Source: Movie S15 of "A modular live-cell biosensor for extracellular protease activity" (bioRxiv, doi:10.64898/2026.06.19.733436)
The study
The authors build eNRGies, genetically encoded sensors of extracellular protease activity. mEGFP sits outside the cell and FusionRed (FR) inside. Cutting of the extracellular site releases mEGFP; γ-secretase then frees FR, which can enter the nucleus. The TGFα-site version is designed to report the cell-surface protease ADAM17; the No-site version is an uncleavable control.

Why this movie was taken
To record the ADAM17 sensor and an ERK activity reporter together in MCF10A human breast epithelial cells given EGF or PBS at time 0. ErkKTR-iRFP is nuclear when ERK activity is low and cytoplasmic when it is high. Eight conditions are arranged in four rows of two, labelled site - pretreatment - stimulus. Pretreatments are DMSO, gefitinib (EGFR inhibitor), MEKi (MEK inhibitor), DAPT (γ-secretase inhibitor) or TMI (ADAM17 inhibitor). Each condition has three images: mEGFP (cyan)/FR (magenta) overlay, FR alone (grey), iRFP alone (grey). Spinning-disk confocal; printed clock -25 to 660 min, about 5 min per frame. Scale bars probably 20 µm, as in the matching figure.

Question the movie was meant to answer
How do the two reporters behave over time after EGF or PBS, and does this differ with sensor type or inhibitor?

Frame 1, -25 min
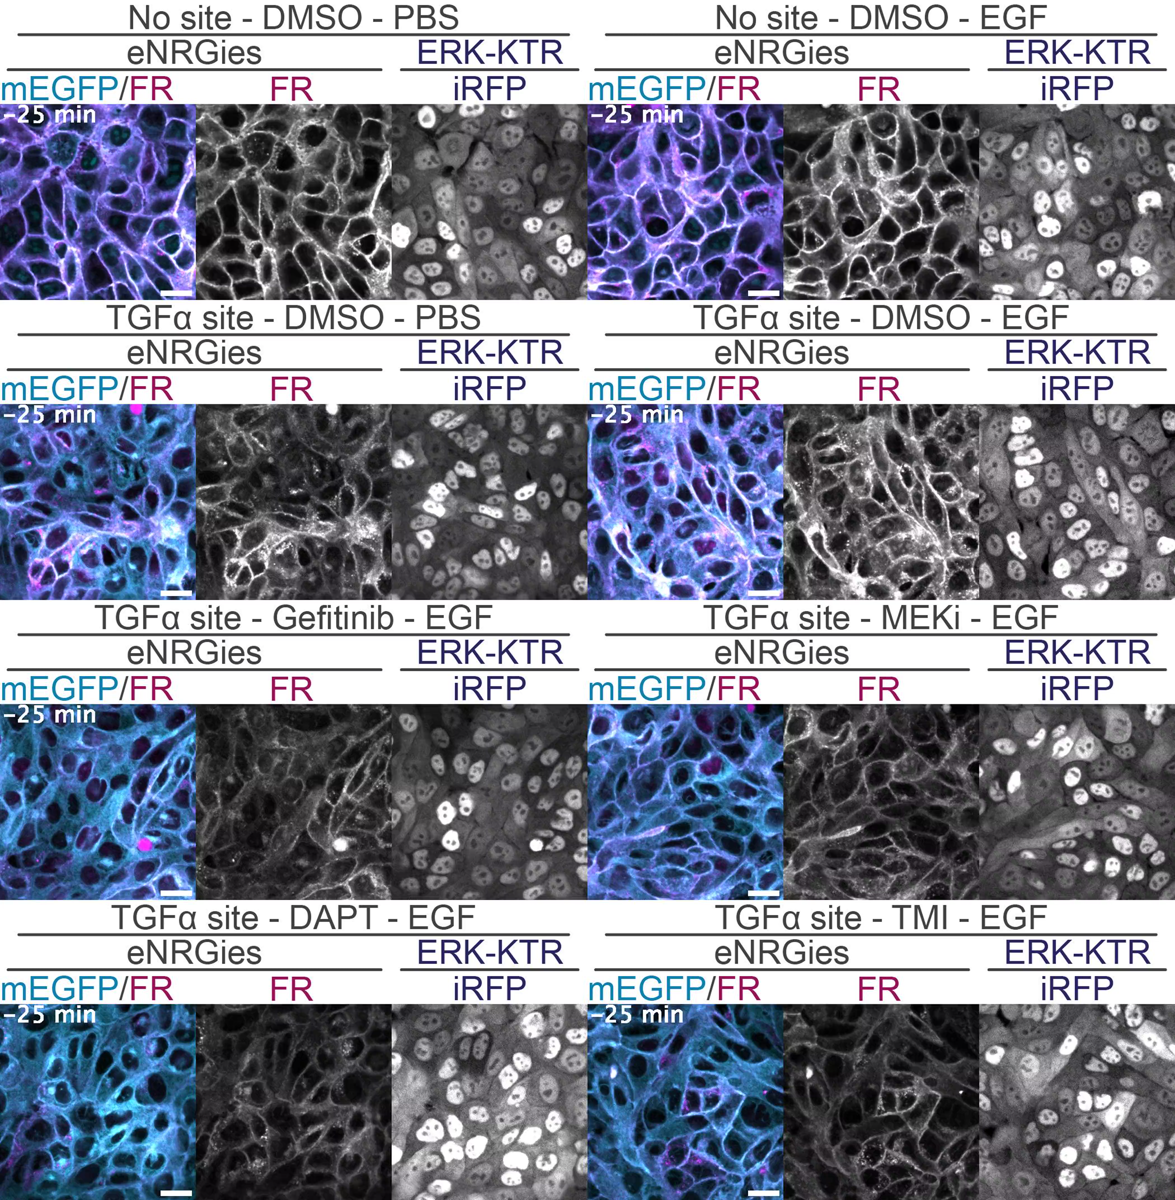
These MCF10A cells form a confluent epithelial sheet, and each cell carries two reporters along one signalling loop. EGF binding to EGFR drives RAS-RAF-MEK-ERK signalling, and active ERK pushes ErkKTR out of the nucleus. In other work, ERK signalling also stimulates ADAM17, which sheds ligands such as TGFα that can re-engage EGFR. The sensor borrows the TGFα cleavage site, so ADAM17 should release mEGFP and γ-secretase should then free FR to enter the nucleus. The inhibitors test each step: EGFR, MEK, ADAM17 and γ-secretase.

Before stimulation, ERK activity is low in most cells of all eight conditions: ErkKTR is concentrated in nuclei, although its expression varies widely and a few cells show a more even distribution. No-site cells keep mEGFP and FR together along their borders, with dark nuclei in FR, as expected for intact sensor at the plasma membrane. TGFα-site cells also have FR at their borders and in puncta, probably trafficking vesicles, but some nuclei already contain faint FR, including under DMSO, gefitinib and MEKi. That suggests some basal cleavage. FR nuclei look darker with DAPT, fitting blocked release, but sensor levels differ between fields, so each condition is best compared with its own baseline.

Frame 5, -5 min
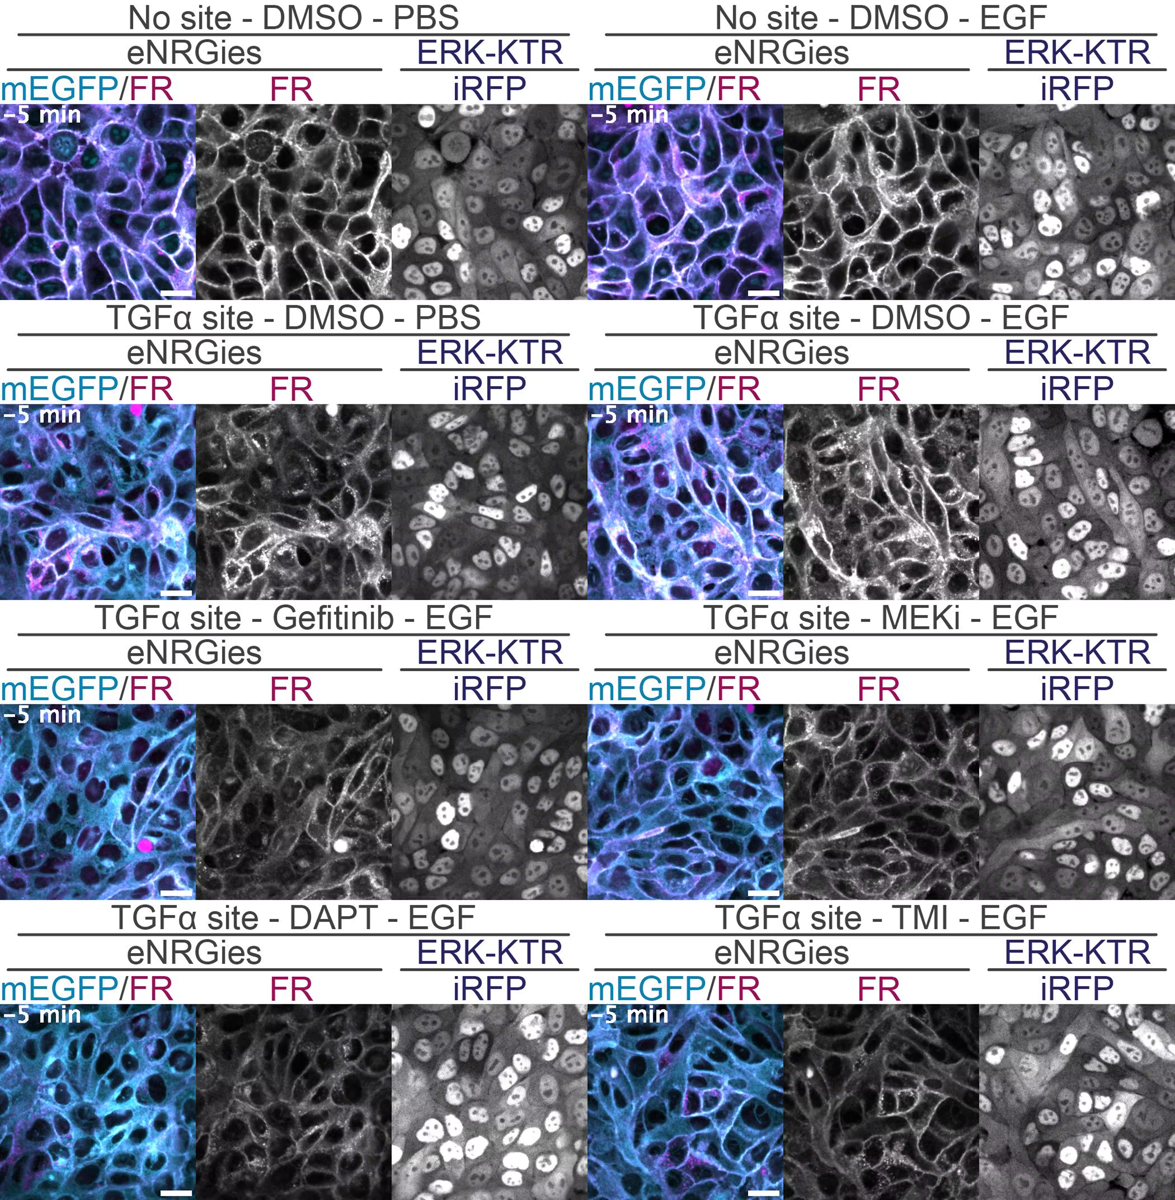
The sheet stays at its low-ERK resting state through these 20 minutes: most cells in every condition keep ErkKTR concentrated in the nucleus, with no coordinated export. FR also keeps its earlier distribution, dark in No-site nuclei and faint in some TGFα-site nuclei, so any continuing basal cleavage is too slow to visibly add nuclear FR or is balanced by loss. Border FR does strengthen slightly in all four inhibitor fields but not in No-site cells. That could mean the inhibitors are already sparing sensor from basal cleavage. FR puncta shift within the TGFα-site cells, consistent with ongoing vesicle traffic.

One No-site PBS cell is rounded among its neighbours, with ErkKTR spread through the cell body. It is probably in mitosis, when nuclear envelope breakdown mixes the reporter with the cytoplasm. A cell at the edge of the TGFα-site DMSO field assigned to EGF rounds up as well, and by -5 min a plate that excludes both reporters crosses it, as expected of metaphase chromosomes. In such cells, the loss of a nuclear ErkKTR signal should not be read as ERK activation.

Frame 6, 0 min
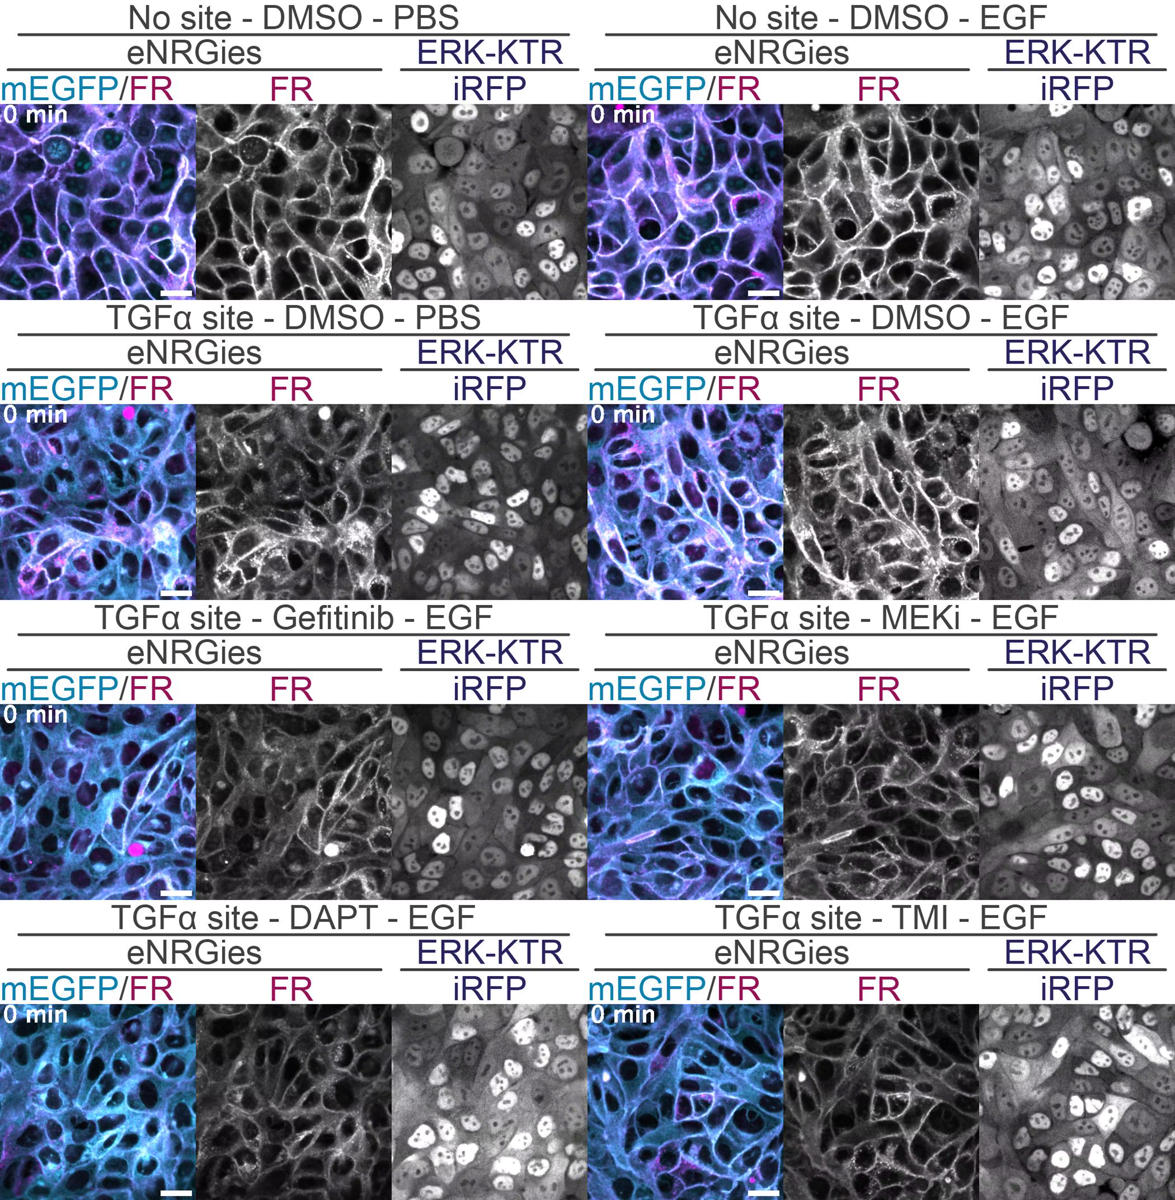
Time 0 marks EGF addition, and the first ERK response is already starting in two fields. In the TGFα-site DMSO and DAPT fields given EGF, the share of nuclei that stand out in ErkKTR falls from about 94% to about two thirds within 5 minutes, while some cytoplasm brightens. ErkKTR stays nuclear in the PBS fields, the No-site EGF field and the gefitinib, MEKi and TMI fields. All fields shift at EGF addition, but nuclear FR does not change and ErkKTR moves only in these two, so early export is more likely than a change of focus. EGFR can activate ERK within minutes, and small differences in when each field received EGF and was imaged could explain why No-site cells show no loss yet.

FR shows no clear new nuclear accumulation anywhere. That is expected this early, because ADAM17 and γ-secretase must each cut the sensor before FR can build up in nuclei.

The rounded No-site PBS cell stays round and has not visibly divided. The TGFα-site DMSO cell is still in metaphase.

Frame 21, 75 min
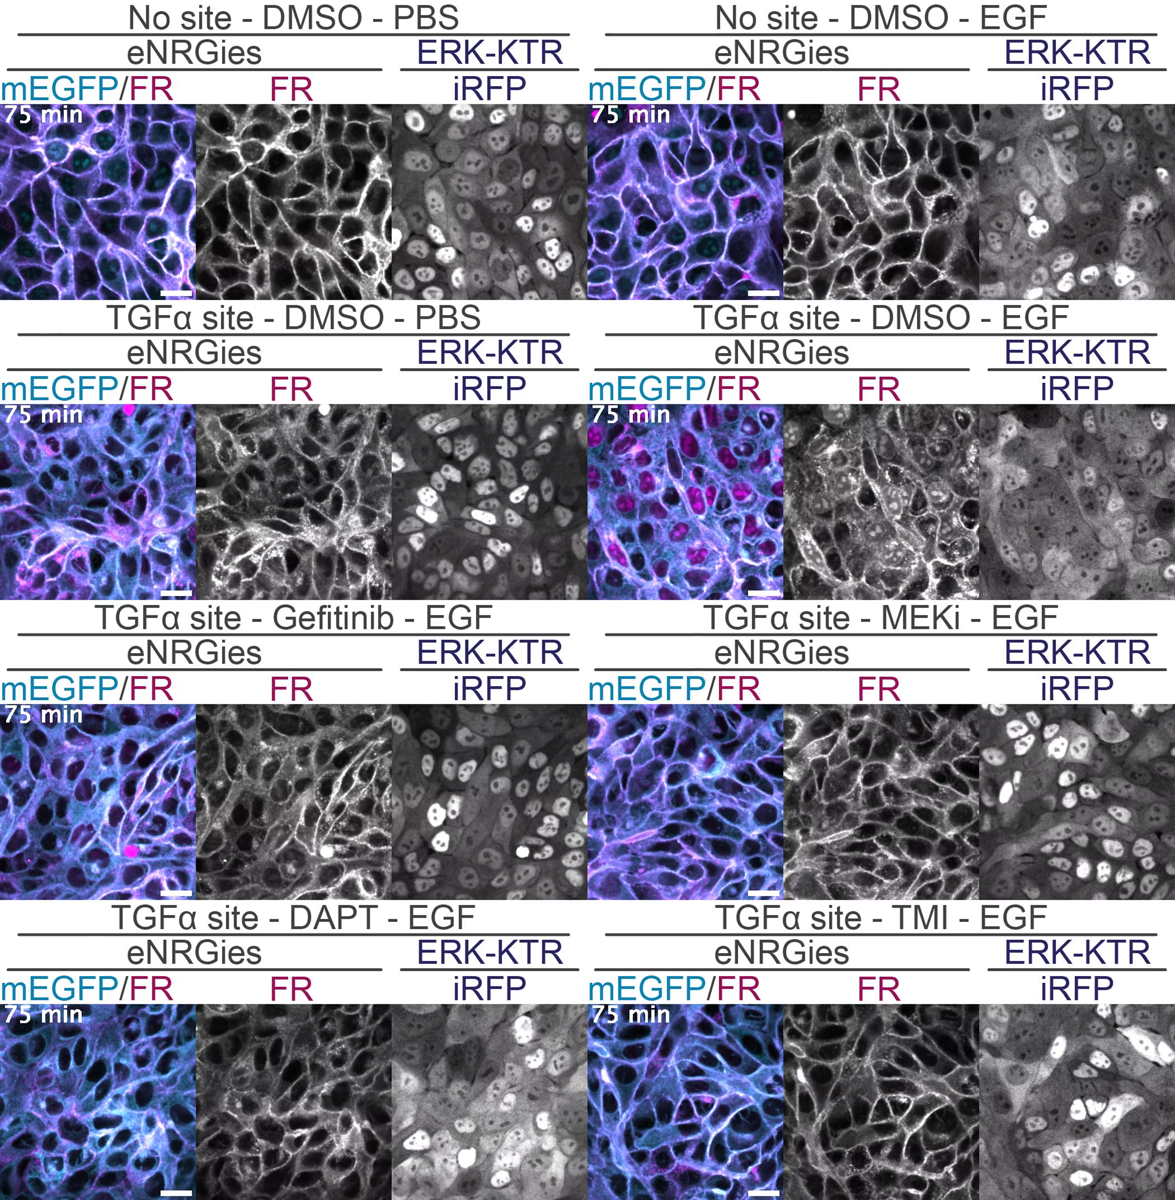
EGF has now driven both steps of the loop, ERK first and sensor cleavage later. ErkKTR leaves most nuclei in the No-site EGF, TGFα-site DMSO and DAPT fields within 5-10 min. TMI cells respond later and only partly: export reaches about 60% of nuclei by 35-40 min, then many refill. Gefitinib, MEKi and PBS cells largely keep ErkKTR nuclear, so the response needs EGFR and MEK. About half of No-site and a third of DAPT nuclei also stand out again by 75 min, so ERK activity is already falling there.

Only TGFα-site DMSO cells given EGF accumulate strong nuclear FR. A few nuclei brighten by 25-30 min and the typical level has doubled by 70-75 min, densest in nucleoli, while border mEGFP falls by about a quarter and border FR less. DAPT and TMI cells keep dark nuclei, as expected if γ-secretase and ADAM17 both must act, although weak ERK activation may contribute under TMI. The absence of this rise under MEKi places MEK-ERK upstream of cleavage; elsewhere, ERK activates ADAM17 through its partner iRhom2 (PMC9482348). Border FR instead climbs in all four inhibitor fields and in TGFα-site PBS cells, but not in No-site cells.

The metaphase cell in the TGFα-site DMSO EGF field divides by 10 min. Its daughters hold nuclear ErkKTR at 40 min while most neighbours do not.

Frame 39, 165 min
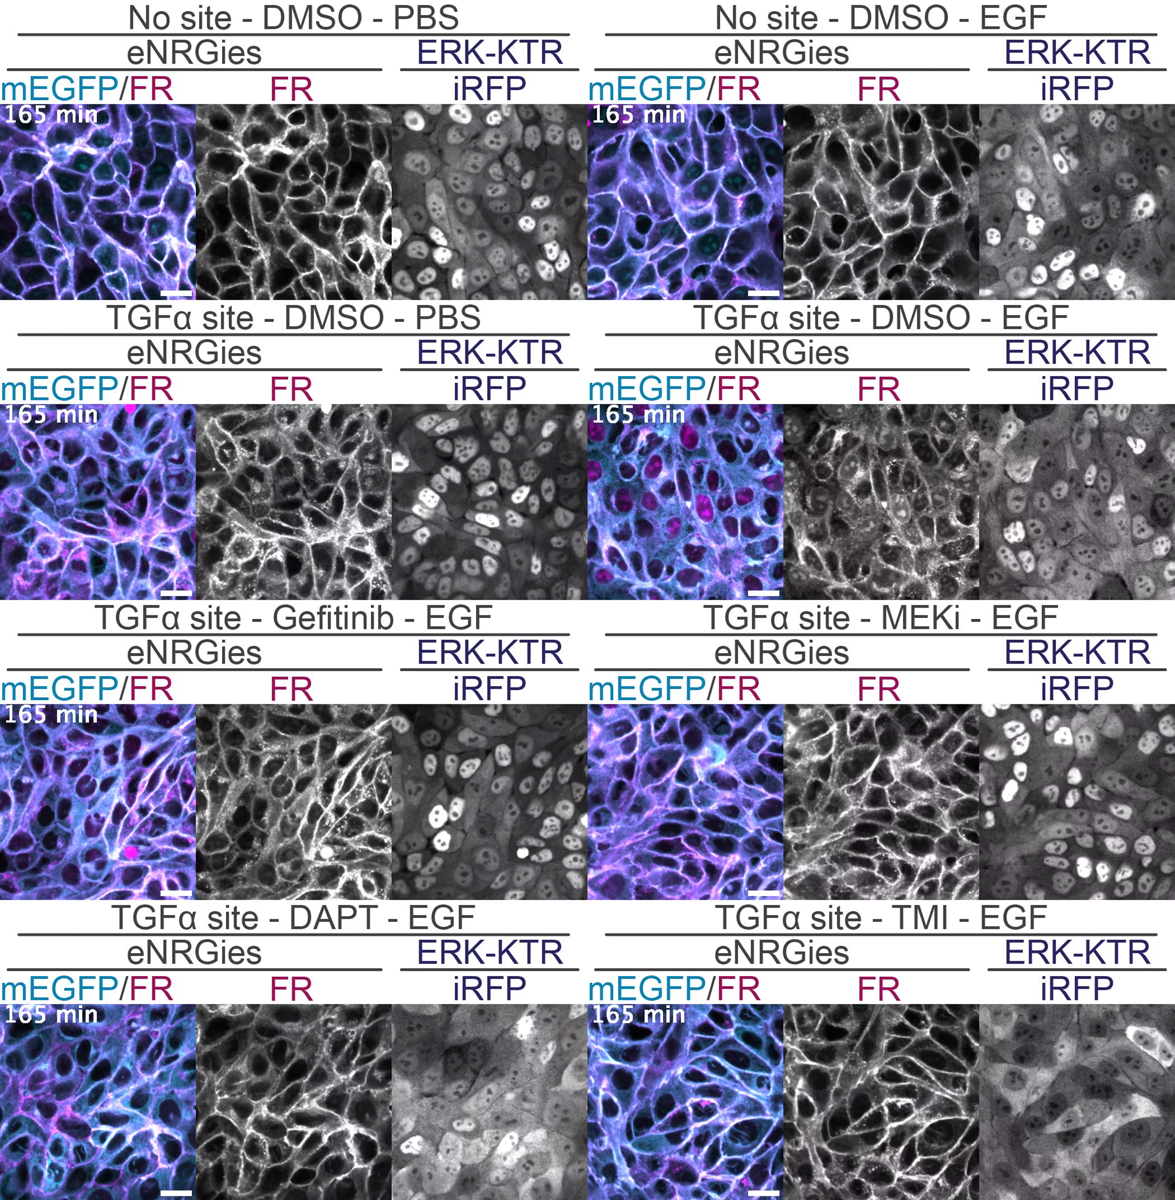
The EGF response is now adapting: ERK activity falls first, then nuclear FR declines. In TGFα-site DMSO cells, ErkKTR begins returning to nuclei around 90 min and is nuclear in about half the cells by 165 min. No-site EGF cells recover slightly further too, so this decline does not depend on sensor cleavage. EGFR internalization and induced ERK phosphatases are probable causes, but neither is visible here.

In the same TGFα-site cells, the typical nuclear FR level peaks at about 75-90 min and has lost over half its rise by 165 min, although the brightest nuclei hold until about 120 min. Freed FR is probably being lost faster than cleavage replaces it. General bleaching is unlikely, since border FR rises in the other TGFα-site fields under the same imaging.

TMI cells behave differently: their remaining ErkKTR-rich nuclei empty after about 105 min, and almost all are depleted by 145-165 min, yet FR stays out of them. ERK activation by added EGF therefore does not require ADAM17, although why it is delayed is unclear. DAPT cells also remain largely active. Gefitinib, MEKi and PBS cells keep mostly nuclear ErkKTR.

Two No-site PBS cells divide at 110-125 min. The cell that was round before EGF instead shrinks between its neighbours without visibly dividing.

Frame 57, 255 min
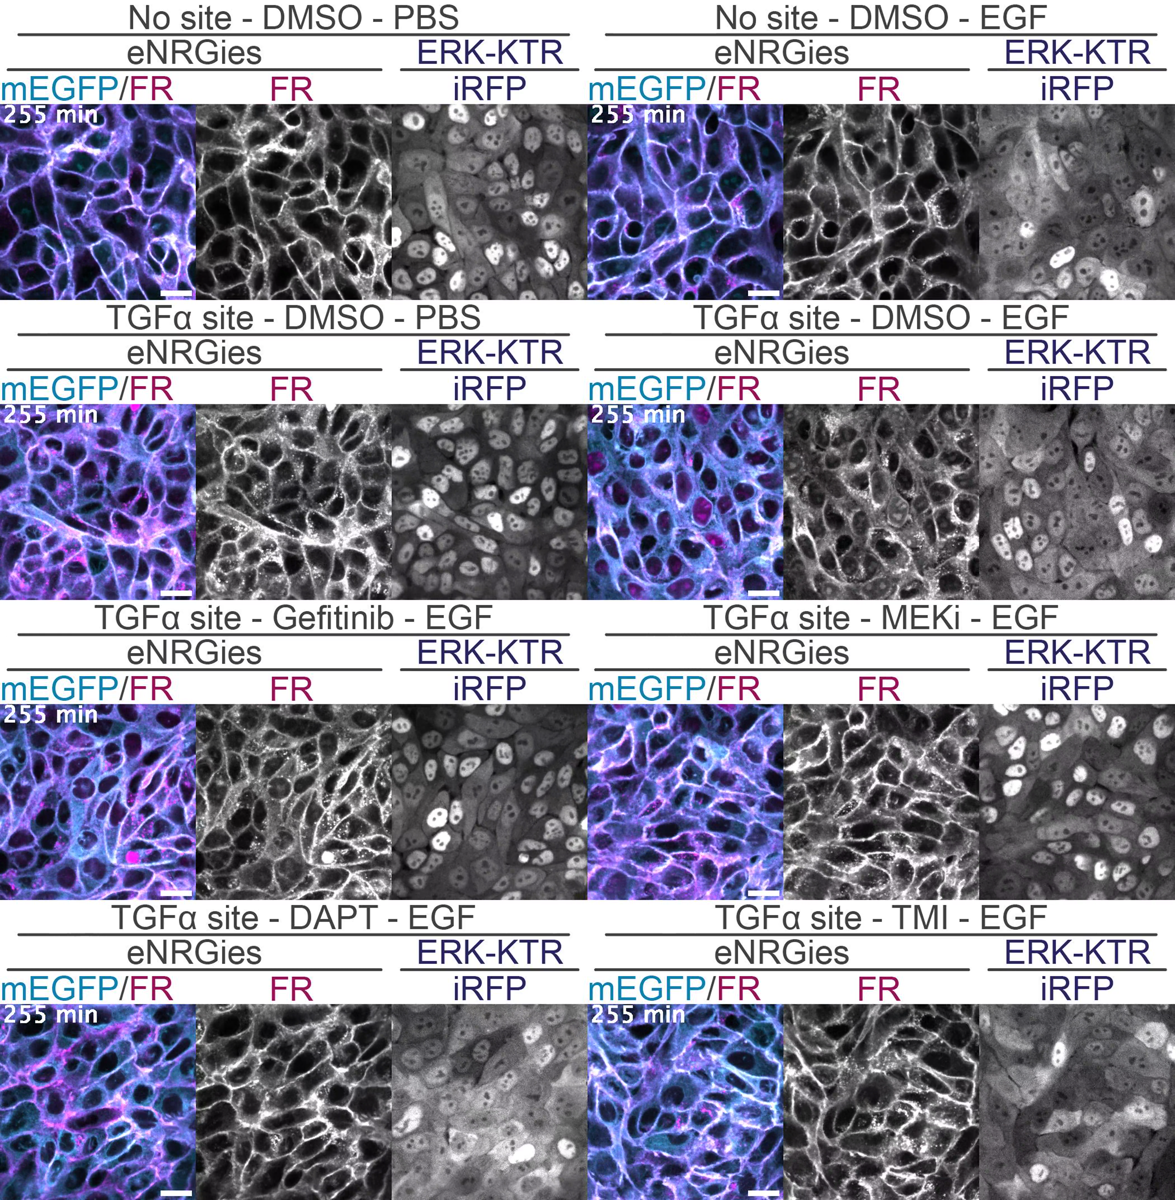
The EGF response is now less a steady shutdown than a patchy, renewed ERK signal, while sensor cleavage stays past its peak. In No-site EGF cells, ErkKTR leaves many nuclei again from about 195 min, leaving only a third bright at 255 min. The earlier recovery was therefore temporary. TGFα-site DMSO cells are mixed, with many nuclei depleted around 195-210 min and some regaining ErkKTR afterwards. Pulses passing between neighbours through shed EGFR ligands could explain this, but this sampling cannot show it.

TMI cells move the other way. Their near-uniform ERK activity ends after about 180 min as ErkKTR refills scattered nuclei, and about a third stand out by 255 min. Their FR gathers in more puncta without entering nuclei, suggesting vesicle traffic rather than release. DAPT cells are mixed. Gefitinib, MEKi and PBS cells still keep mostly nuclear ErkKTR.

The second ERK phase brings no matching rise in nuclear FR. In TGFα-site DMSO cells it keeps fading while border FR stops falling, so delivery and cutting may be near balance. One such cell loses its nuclear FR at 230 min as it enters mitosis and is in metaphase by 245-255 min, so division can also erase this record of cleavage.

